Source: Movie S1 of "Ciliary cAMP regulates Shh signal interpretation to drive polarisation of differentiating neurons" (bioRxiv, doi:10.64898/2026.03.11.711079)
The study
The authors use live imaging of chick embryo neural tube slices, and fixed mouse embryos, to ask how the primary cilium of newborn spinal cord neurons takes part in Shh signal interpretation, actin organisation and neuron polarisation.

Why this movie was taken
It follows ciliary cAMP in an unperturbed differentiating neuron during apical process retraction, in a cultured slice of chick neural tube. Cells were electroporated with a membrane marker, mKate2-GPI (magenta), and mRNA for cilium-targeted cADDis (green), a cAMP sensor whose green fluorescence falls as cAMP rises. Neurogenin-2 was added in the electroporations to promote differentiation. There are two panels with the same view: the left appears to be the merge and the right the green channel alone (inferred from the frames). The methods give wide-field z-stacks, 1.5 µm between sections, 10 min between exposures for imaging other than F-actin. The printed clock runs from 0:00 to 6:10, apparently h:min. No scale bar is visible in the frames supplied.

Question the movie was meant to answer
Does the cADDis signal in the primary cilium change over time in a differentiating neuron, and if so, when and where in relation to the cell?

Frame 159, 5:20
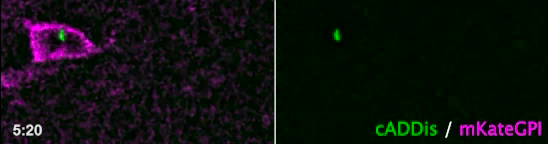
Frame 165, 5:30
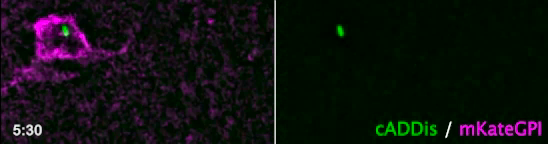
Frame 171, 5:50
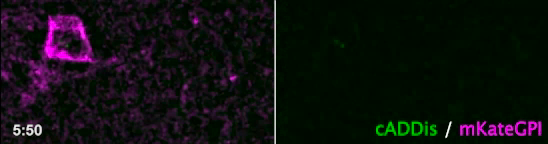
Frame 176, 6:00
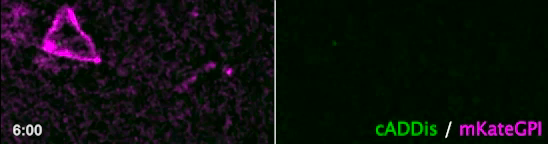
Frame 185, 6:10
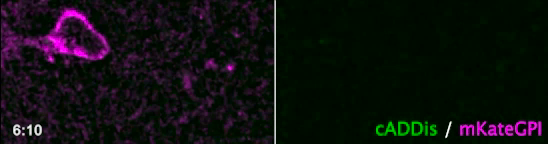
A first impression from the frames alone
Ciliary cADDis collapses within one interval and leaves two specks about a rod length apart, which suggests more than a sensor response. At 5:40 the cADDis rod is near its brightest. At 5:50 almost all the signal is gone, leaving two faint specks near its former site. One speck remains at 6:00 and a bare trace at 6:10, while the mKate2-GPI outline stays sharp. A cAMP-only response should dim a rod evenly and keep its shape. Two separated specks instead resemble the surviving ends of a cilium, or a base plus a shed fragment. From general knowledge, downward cAMP sensors usually lose only part of their fluorescence, so a loss near 90% may exceed the sensor's range, although display thresholding could exaggerate it. High cAMP could also trigger or accompany cilium shortening or shedding, which would make the two readings successive steps of one event. Tilting or movement in depth remains possible.

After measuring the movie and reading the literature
Cilium sensor glow collapses, leaving two faint specks
In one newborn chick neuron the glow of a cAMP sensor in the primary cilium falls by nearly nine tenths between two images, more than the average drop in the paper's own drug test, but the movie cannot show whether the cilium broke, moved out of view or only dimmed.

What cannot be tested comes first: Movie S1 has no cAMP-insensitive ciliary label, and the raw stack is not available. The cause of the collapse is therefore open, and everything about the specks rests on one cell.

A newborn spinal neuron draws in its apical process, and its rebuilt primary cilium rides into the cell body carrying cADDis, which dims as cAMP rises. The observation holds. The green sum rises about tenfold from 2:50 to 5:30, then falls 88% between 5:40 and 5:50 and fades further. Two peaks remain, 7.8 px apart, where the rod had been 9.6 to 11 px long; one is left at 6:00. Membrane sharpness and green background do not change, which excludes bleaching and whole-image defocus.

The collapse is the paper's own result: a sharp reduction in 10 of 10 cells. Figure 1E shows this cell, with both specks inside one dashed cilium, though the passages read do not mention them.

What goes undiscussed is size. Forskolin lowers mean green cADDis only to about half, and the mCherry-normalised ratio by 10 to 14% (Figure S1), though in progenitors. Control means in Figure 2 fall about 30%. An 88% fall probably includes something besides cAMP, or a display black level that hides dim signal (inference).

That need not be shedding. In DMSO Movie S6 the cilium at 4:00 is two equal specks and its sum is down 43%; 10 min later it is one bright body. A split look can thus reverse. The S6 dip is half the size of the S1 step, and S1 does not recover, so the match is imperfect. A faint green object elsewhere in S1 is as bright as the specks in earlier images, and none of the 4 other movies ends in two specks. Earlier work by the group reports the reassembled cilium maintained during axonogenesis. For cilium loss stand its abruptness, single-interval loss in cultured cells, and cAMP-driven resorption in HEK293 cells scored after 3 h.

Late loss is seen in 2 of 2 control movies (S4, S6) and not in 2 of 2 perturbed ones (S5, S7). This ties it to the GPR161/Smo manipulations in these few cells, but dimming and cilium loss would both give that result.

I favour a cAMP rise plus optical or display loss (45%), over cAMP alone (20%), cilium loss (18%) and depth movement alone (17%). What remains is a caution: the reference-tagged sensor was made, and used in differentiating neurons it would decide.

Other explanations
CAMP rise alone (20%). For: authors' reading, 10/10 cells; absent in S5 and S7; forskolin effect is fast. Against: size exceeds the mean forskolin drop; no reference in S1. Forskolin was tested in progenitors and may not saturate the sensor.
Cilium shedding, severing or fast resorption (18%). For: abruptness, two peaks within a rod length, no recovery in 20 min; instant loss known in cultured cells. Against: reversible two-speck image in S6; 0 of 4 other movies end in two specks; reassembled cilium reported maintained in axonogenesis and Arl13b-positive cilia shown at that stage in Figure 1B,C; similar faint green signal elsewhere in the field; no displaced rod seen in the field at or after 5:50.
Movement out of the shown depth alone (17%). For: cell appears as a hollow ring, so the view may be few planes (inference); rod turned from near vertical at 5:30 to horizontal at 5:40; S6 looks defocused before loss. Against: stacks are 40-50 planes at 1.5 um; loss follows perturbation (2 of 2 against 0 of 2, few movies); membrane unchanged.
Bleaching or whole-image defocus: excluded by measurement.

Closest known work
Nearest: PMC7252506 (opened at passages), same group and tissue: Arl13b particle elongates in the withdrawing process and the reassembled cilium is maintained in axonogenesis. Same structure and stage; no loss on entering the soma reported, which counts against shedding.
PMC6699714 (opened at passages): whole-cilium loss within one imaging interval. Same abruptness; cultured cells, structural marker.
PMC5964327 (opened at passages): forskolin or isoproterenol causes PKA-dependent cilium resorption. Same proposed order; HEK293 cells, fixed after 3 h, so far slower sampling than 10 min.
PMC11320830 (opened at passages): cilia deconstruction in postmitotic cerebellar granule neurons, severing rare; EM of fixed tissue.
PMC5653239 (abstract only): ciliary shedding at delamination, an earlier event.
Left as new: only the note that this cell's drop exceeds the mean forskolin response and leaves an uneven residue.

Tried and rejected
Bleaching and whole-field defocus. Specks as pixel noise in the 5:50 image (next maximum 8 against 22 and 32), although other real faint green signal of equal brightness exists earlier. Rod displaced in view (none). My first S6 measurement gave a 66% dip, but its disc left out the second speck; the corrected wider discs give 43%, and the larger number is withdrawn. In the widest S6 disc the recovery (40380 to 50602, noise SD about 9000-10000) is only about one SD; in the narrower disc (30026 to 41340, SD about 3500-4000) it is clearer, but that disc also leaves out one speck. The return of the peak from 125 to 209 is the firmest sign. S7 dips were discarded because labels inflated the noise.

